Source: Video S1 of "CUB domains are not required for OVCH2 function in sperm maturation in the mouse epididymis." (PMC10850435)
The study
OVCH2 is a trypsin-like serine protease secreted in the mouse epididymis; males without it are sterile. It carries two C-terminal CUB domains, a motif that in other proteins helps bind partners and substrates. The authors used CRISPR/Cas9 to make mice lacking one or both CUB domains and examined their reproductive organs, sperm and fertility.

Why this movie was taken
It illustrates the computer-assisted sperm analysis (Hamilton Thorne CEROS II). Sperm released from the cauda epididymis of 16-week-old males were incubated 15 min at 37°C, then filmed in a 20 µm-deep slide. Left panel: wild type (Ovch2+/+). Right panel: homozygous deletion of both CUB domains (Ovch2Δ1,2/Δ1,2). The caption also names two other genotypes, but only these two are labelled in the frames. Overlaid colours are the software's classes: green motile, red static, pink hyperactivation, cyan progressive, yellow late track, grey late entry, dark blue border crosser. Frame interval, playback speed and scale are not given.

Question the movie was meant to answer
Does sperm movement differ between wild-type males and males lacking both CUB domains, and if so how?

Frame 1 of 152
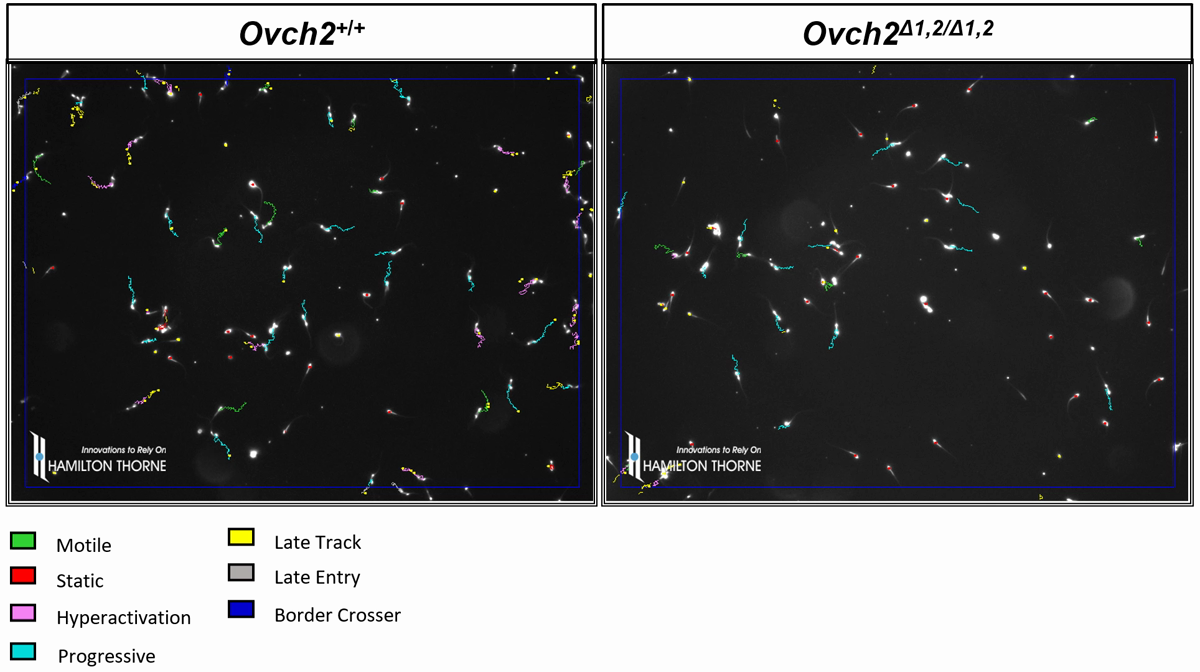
These are mature mouse sperm released from the cauda epididymis, each a hooked head carrying the nucleus and a long flagellum. Dynein motors bend the axoneme using ATP from midpiece mitochondria and from glycolysis along the tail. Sperm leave the testis unable to swim properly and gain that capacity as epididymal secretions, OVCH2 among them, remodel their surface. Once released, bicarbonate raises cAMP and quickens the beat; later, calcium entry through CatSper can drive the deep, asymmetric bends of hyperactivation. The experiment asks whether OVCH2 needs its CUB domains, perhaps to hold partners or substrates, for sperm to move normally.

After 15 min of incubation, both populations contain swimmers. The software has already drawn their paths, so this frame summarises movement over a recording interval. Wild-type sperm leave many progressive tracks, whose zigzag reflects the head swinging with the flagellar beat, and several convoluted ones classed as hyperactivated, alongside some static cells. Sperm lacking both CUB domains also include progressive swimmers, so the deletion does not abolish flagellar function, but static cells appear more common and hyperactivated tracks scarcer. One field per genotype cannot establish that difference, and a static sperm may be dead, stuck or merely quiescent.

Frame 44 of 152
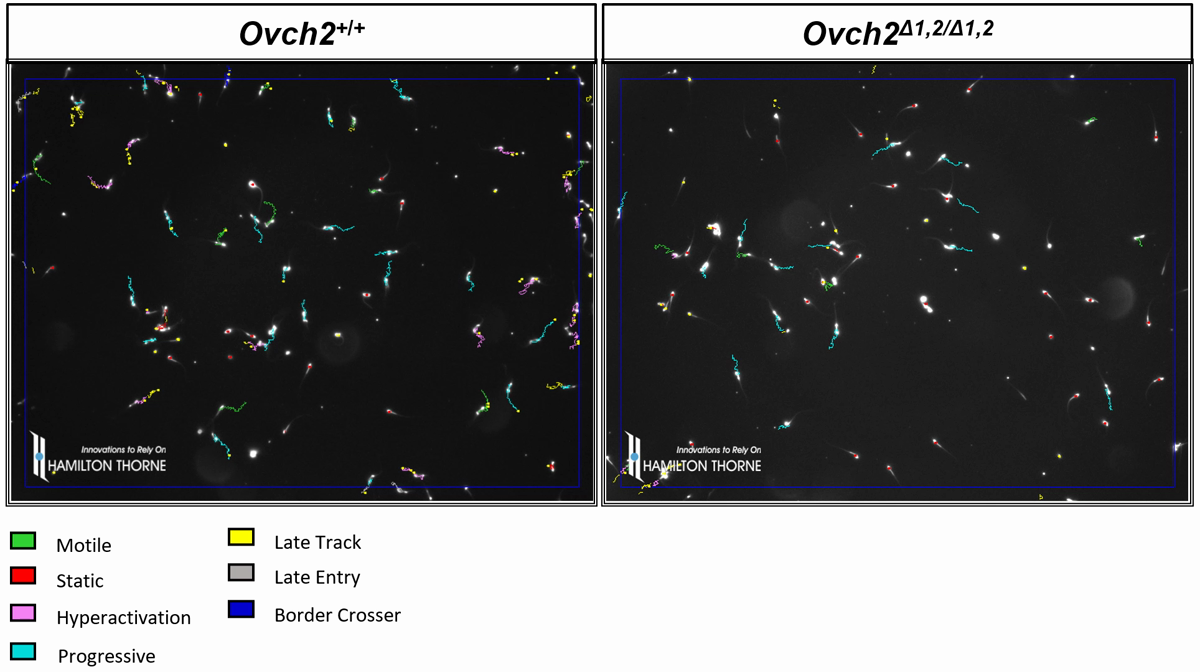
Neither sperm population can be read for behaviour over nearly all of this interval, because both recordings are held as still images. The motionless heads do not mean that the axonemes had stopped: the long progressive paths already drawn show that many of these cells swim.

Only in the last two or three frames do the wild-type sperm start to move. Heads shift slightly along their paths while their flagella change shape, as expected when dynein begins to be seen bending the axoneme in successive images. The sperm lacking both CUB domains stay frozen.

The apparent excess of static cells and scarcity of hyperactivated paths among the mutant sperm come from the same single picture, so holding it adds no support. Nor does a static cell's unchanged position yet tell us whether its axoneme is inactive, short of ATP or held by a stuck head.

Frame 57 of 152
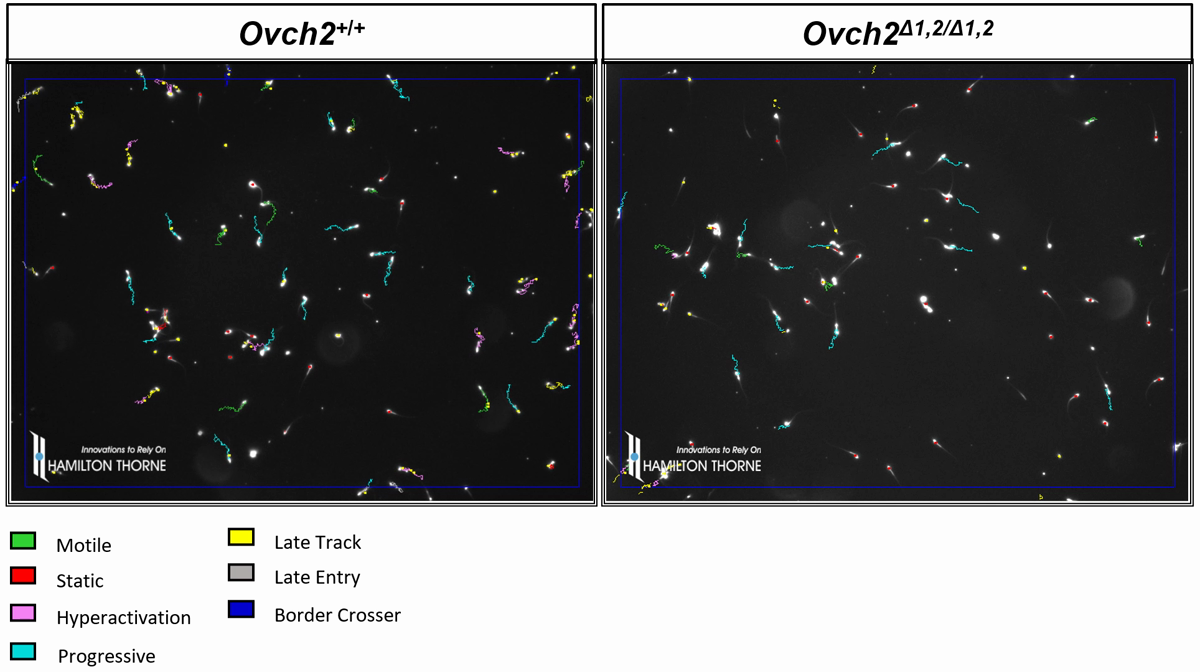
Wild-type sperm are now visibly swimming: progressive cells advance along zigzag paths already drawn for them, and most cover nearly the whole path, two or more head lengths. Each path wobbles because the flagellar beat swings the head from side to side while its net thrust carries the cell forward, so these axonemes have working dynein and ATP.

Isolated static wild-type sperm stay in place beside these swimmers. The small clump classed as static does not: its heads swing and change places throughout, so some of its members are probably beating while held together.

Sperm lacking both CUB domains show no displacement, but this holds even for those classed as progressive. Their recording is therefore probably paused while the wild-type one plays; real paralysis would contradict their own tracks. The two populations cannot be compared for speed here.

The classes remain whole-recording summaries, so no switch into hyperactivation can be inferred.

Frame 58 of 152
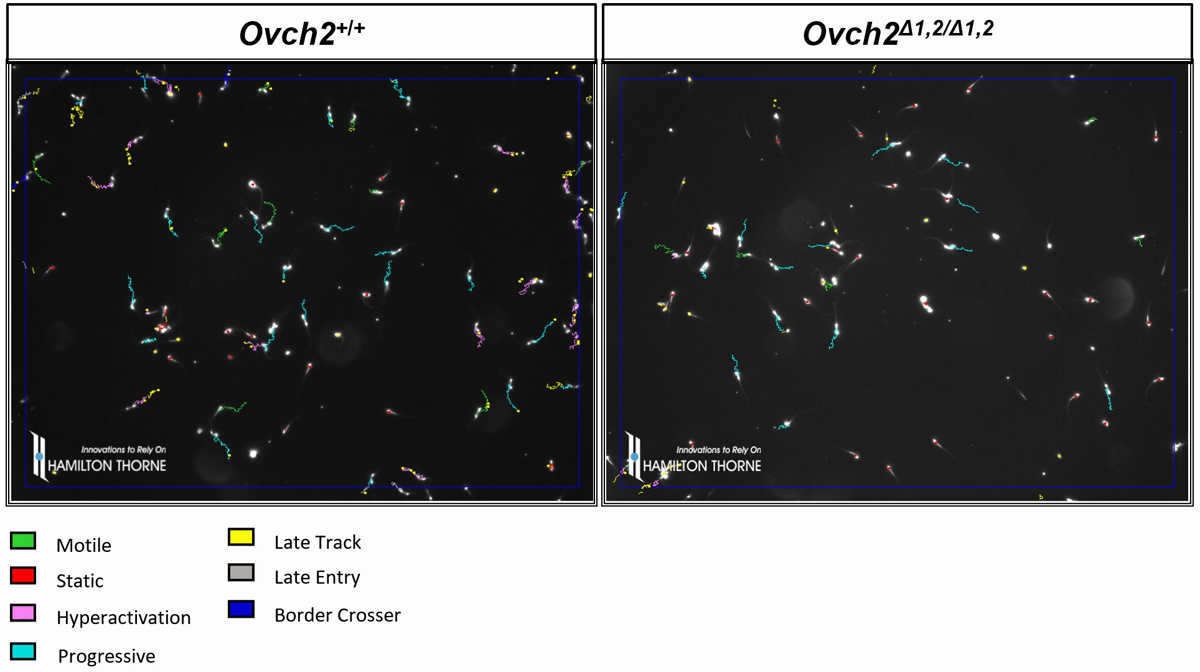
No new swimming took place here: the wild-type recording has restarted. Nearly every motile sperm switches at once to the opposite end of its own path, whether progressive or hyperactivated, while static cells stay put. Real sperm could not all retrace their routes together.

The restart does reveal direction. Several progressive cells now have their flagellum trailing behind and their path lying ahead of the head, as expected when a beat travelling from midpiece to tip pushes the cell head-first. Each path is therefore the distance covered in one short recording, and the wild-type static cells made no headway in that time.

Several hyperactivated wild-type cells now sit at the hyperactivated end of a path that continues as a late track. Probably the software lost these vigorously swinging heads and picked up the same cell again, so track fragments should not be counted as separate sperm.

Sperm lacking both CUB domains remain in a still image, so their motility cannot yet be compared directly.

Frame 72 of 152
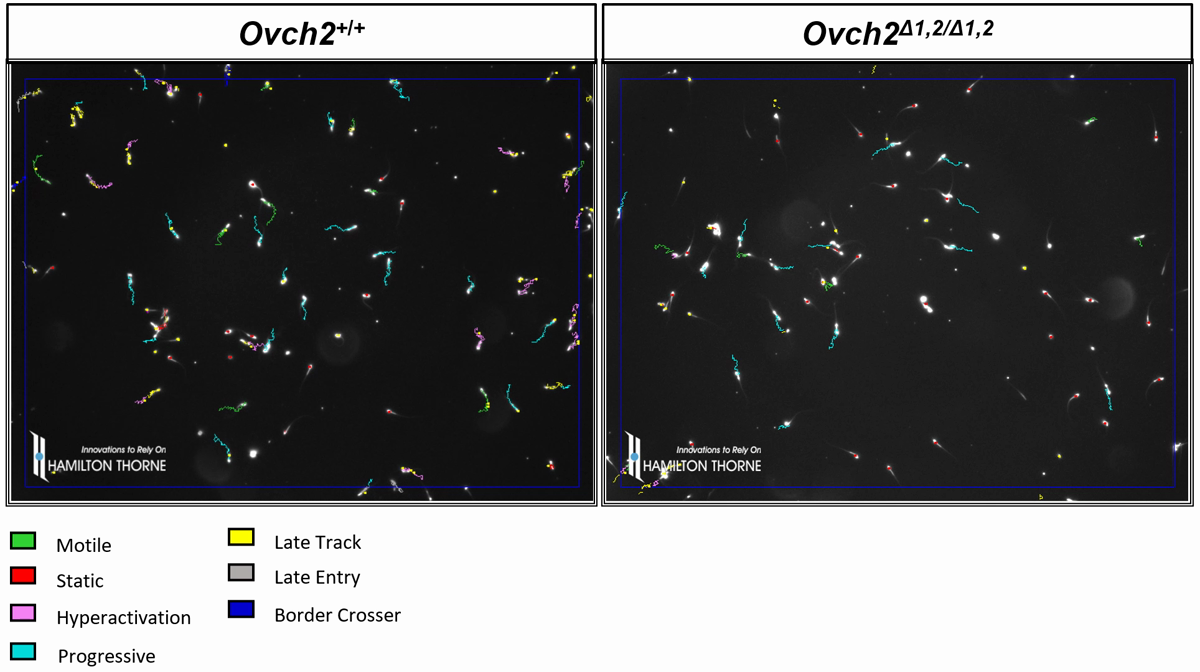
The wild-type sperm are swimming again, carried forward by repeated flagellar bending. Progressive cells advance step by step along the paths that lay ahead of them, and by now most have crossed nearly the whole path, typically more than two head lengths. The class called merely motile is moving too: three such cells follow strong arcs that bend the same way as viewed. An asymmetric beat would explain these curves, though the flagellar waveform is not resolved.

Some hyperactivated cells have passed from their hyperactivated path onto the adjoining late track. This supports one sperm being split into two tracks, rather than a physiological switch. Most hyperactivated cells also travel, gaining nearly as much net ground as progressive ones but by a more winding route, as expected if large bends swing the head widely while still giving thrust. Isolated static cells remain in place while neighbours swim, so the medium itself supports motility.

Sperm lacking both CUB domains are still shown frozen, so this interval says nothing about how OVCH2 affects their movement.

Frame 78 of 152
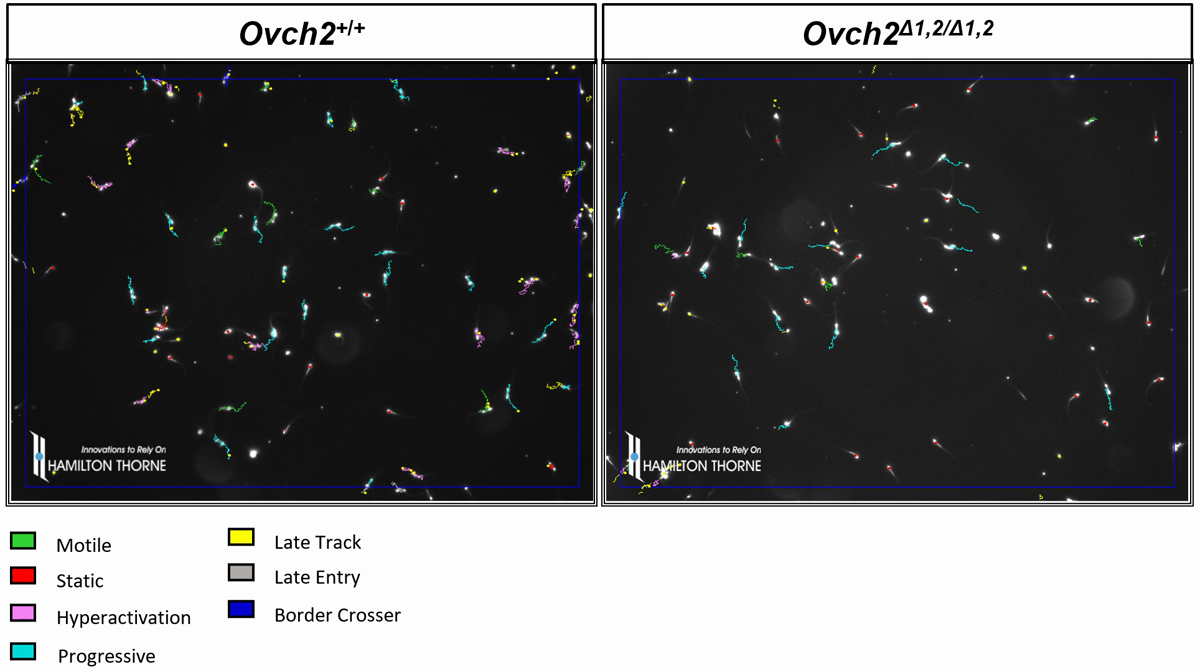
The wild-type sperm show no new behaviour here: their recording restarted at once, sending nearly every motile cell back to the beginning of its path, and then replayed the same swimming. Progressive cells near the middle have since moved forward again by about a head length, each covering only part of its path. Thrust from the beating flagellum accounts for this advance. Hyperactivated cells move too, by somewhat less over these first steps, while their heads swing widely. Isolated static cells hold position. These are the same sperm measured again, so the repeat adds no evidence about how many respond this way.

Beside the static clump, a progressive sperm runs along its short path and arrives at the clump's edge. Clumps of this kind can therefore lie in the way of free swimmers, which may be how they gather members.

Sperm lacking both CUB domains remain frozen on screen. Their drawn tracks still record progressive movement, but any speed or beat defect cannot be judged from this interval.

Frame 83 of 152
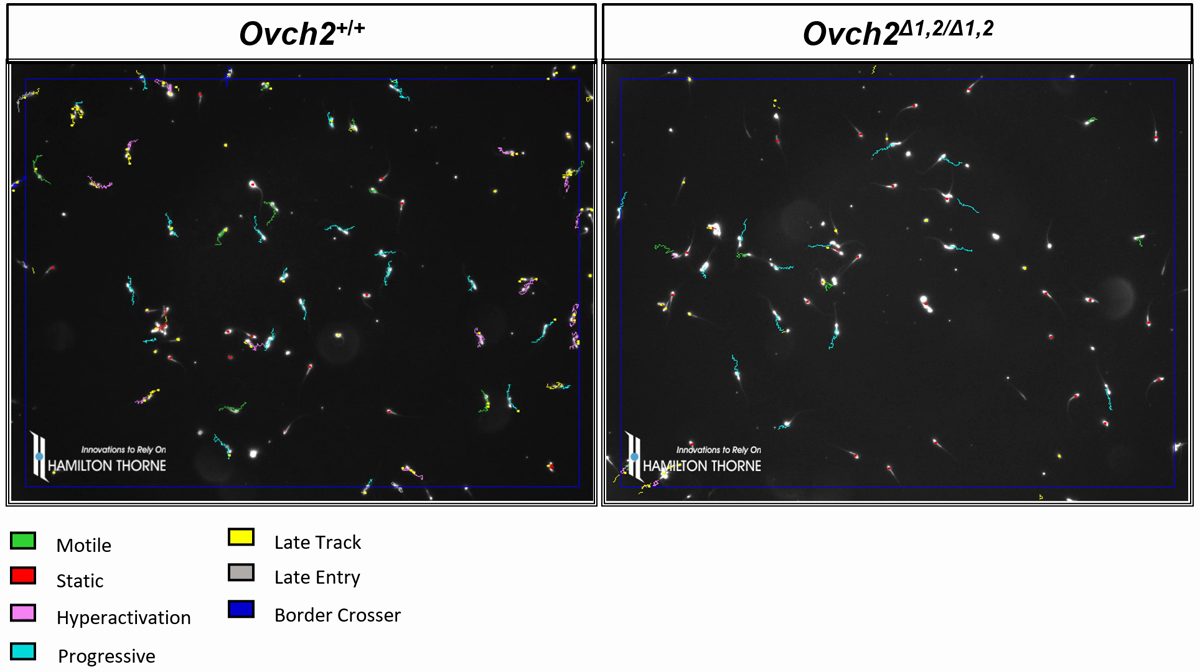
The wild-type sperm keep swimming through the same replayed recording. Progressive cells gain roughly another head length along their paths, and the cell of the merely motile class moves further round its arc. At this scale viscosity outweighs inertia, so a sperm cannot coast: each gain implies that its dynein motors were still bending the axoneme and consuming ATP.

A progressive sperm that swam up beside the static clump appears to run into it. The clump's heads then splay and swing round from frame to frame, far more than an isolated static cell does. Its members are thus probably beating while attached to one another, with a swimmer adding its own push; "static" therefore need not mean dead.

Hyperactivated cells shift along their paths by nearly a head length, so this software class still allows net travel. That fits vigorous, asymmetric beating in a thin chamber, although the flagellar bends are not resolved.

Sperm lacking both CUB domains remain a frozen image, so their beat and speed still cannot be compared with wild type.

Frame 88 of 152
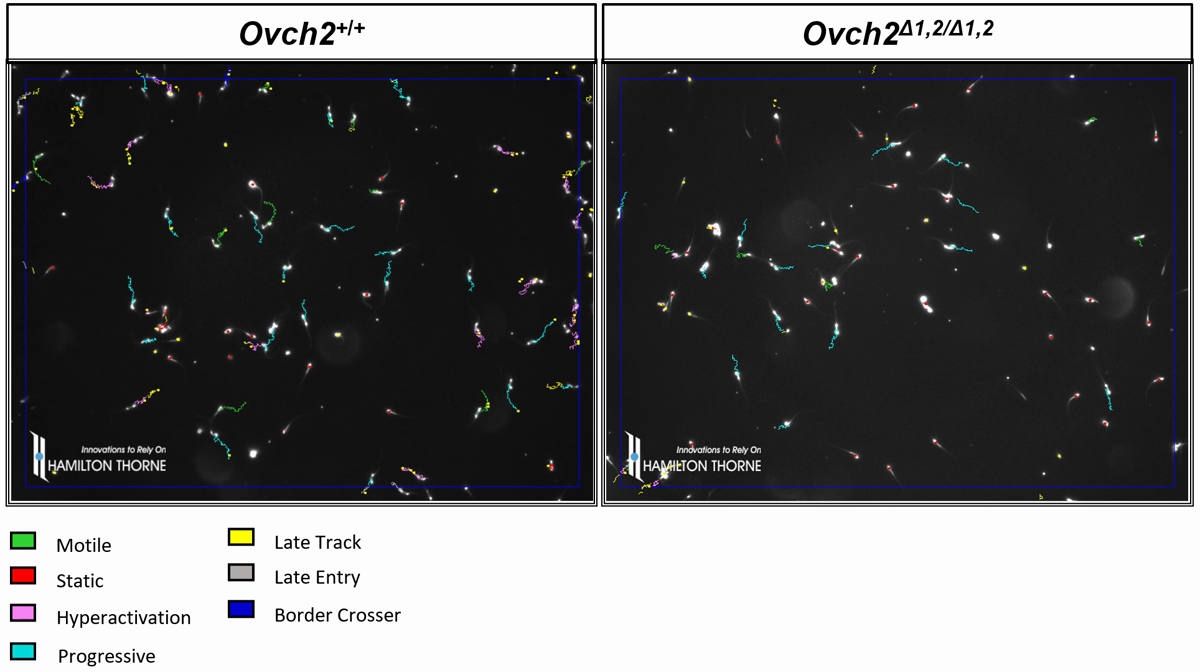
The wild-type sperm complete the short recording, then are returned to its start. Until then, several progressive cells kept gaining ground in small steps. One near the middle reached the far end of its path, so its axoneme kept beating to the end of the recording rather than giving one brief burst. The merely motile cell on the arc kept turning in the same direction, as expected from a persistent bias in flagellar bending, perhaps set by calcium or by contact with the chamber wall.

The final jump puts nearly all motile cells back at the beginning of their paths, flagella trailing, while static cells stay put. It comes at the regular loop interval, so it is not a biological reversal, and these cells are not new evidence.

Sperm lacking both CUB domains remain a still image. Their progressive tracks show that some swam, but not whether their beat differs from wild type.

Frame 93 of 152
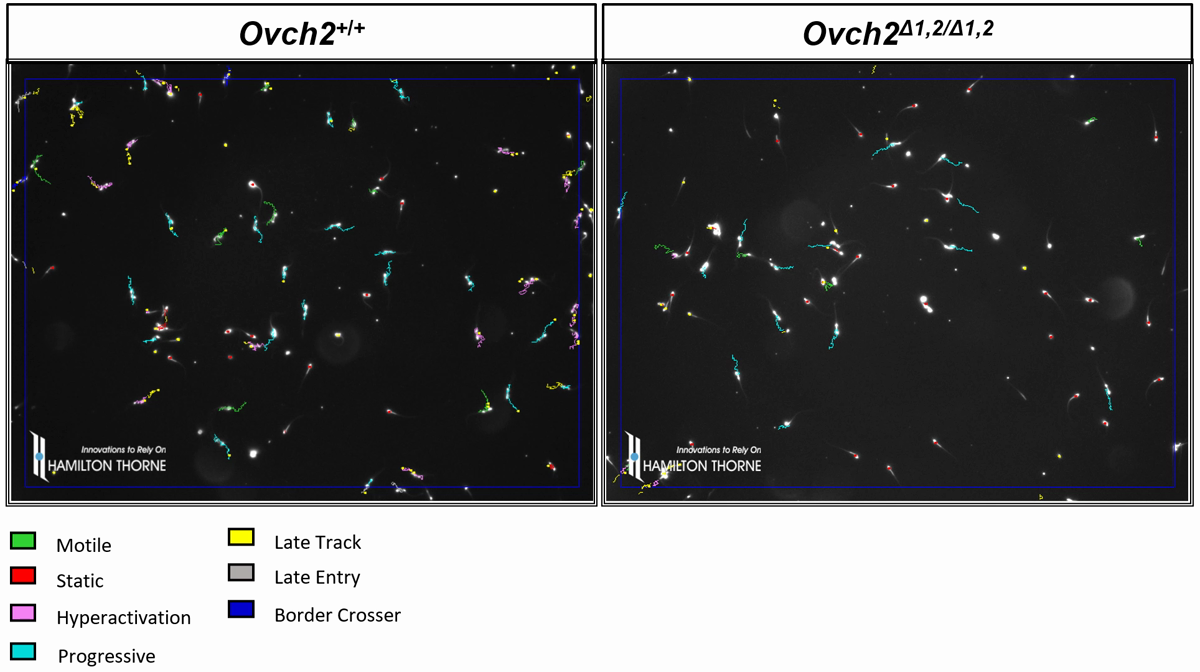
Wild-type sperm begin the same short recording again. Progressive cells near the middle of the field each gain about a head length along their paths, in small steps. Over the same interval hyperactivated cells make somewhat less headway along more winding paths, and isolated static cells stay put.

These cells share one medium and one incubation, so the differences probably lie within the sperm, such as viability, ATP supply, or how far cAMP and calcium signalling has advanced. In other mouse work, hyperactivation is often scored after 90 min of capacitation [PMC11192932], although velocity and head swing rose within 15 min in sperm whose calcium had been depleted and then restored [PMC10879342]. At 15 min, therefore, some tracks classed as hyperactivated may be vigorous early beating; the class rests on head path, and flagellar bends are not resolved here.

Because this is a replay, it adds no new cells. Sperm lacking both CUB domains remain a still image, so whether the deletion alters their beat stays untested here.

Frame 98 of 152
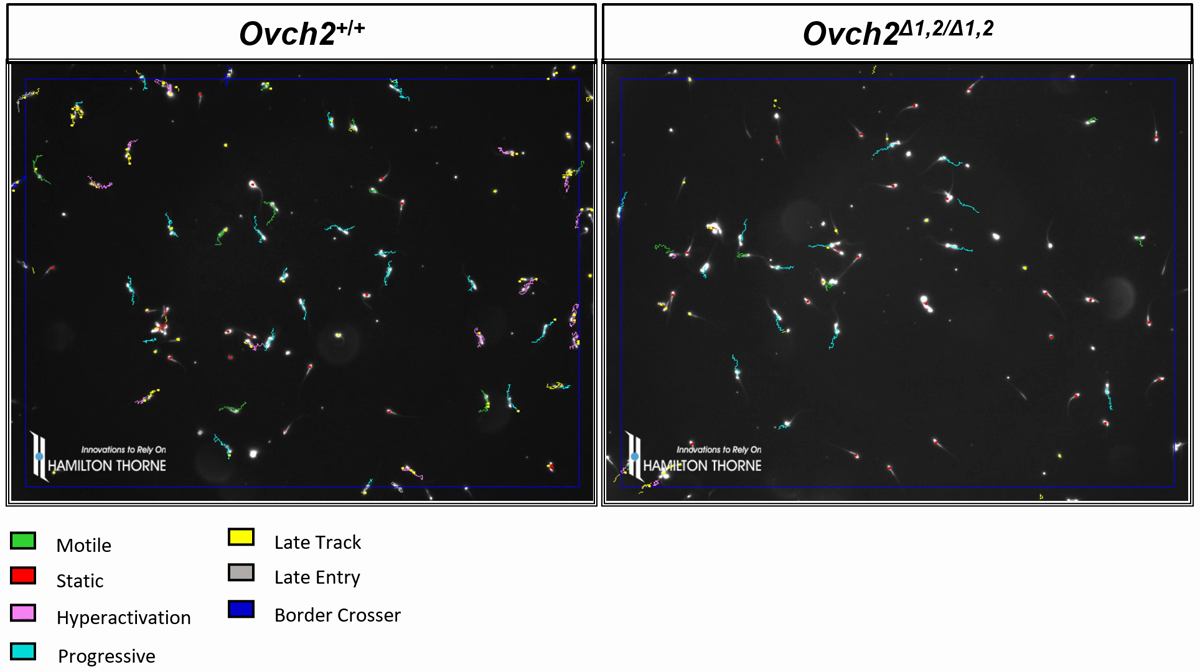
Sperm lacking both CUB domains begin to move at the very end of this interval: their still image gives way to playing footage, and in the last frame heads and flagella of progressive cells have shifted slightly. Flagellar bending is therefore just becoming visible in the mutants, though the displacement is too small to judge thrust or speed.

Wild-type sperm continue the same replayed swim, beating without an evident pause. Progressive cells near the middle of the field gain about a head length, while the motile cell on the arc goes further round its curve. A nearby progressive sperm with a short path changes its head outline, perhaps because the flat, hooked head swings or rolls with the beat. Heads in the static clump again swing round one another, which fits beating among attached cells.

Sterility need not come from failed swimming. In other mouse work, complete loss of OVCH2 leaves the sperm surface protein ADAM3 unprocessed, and sperm fail to migrate into the oviduct [PMC10125973]. CUB domains might serve that step, but nothing here measures it.

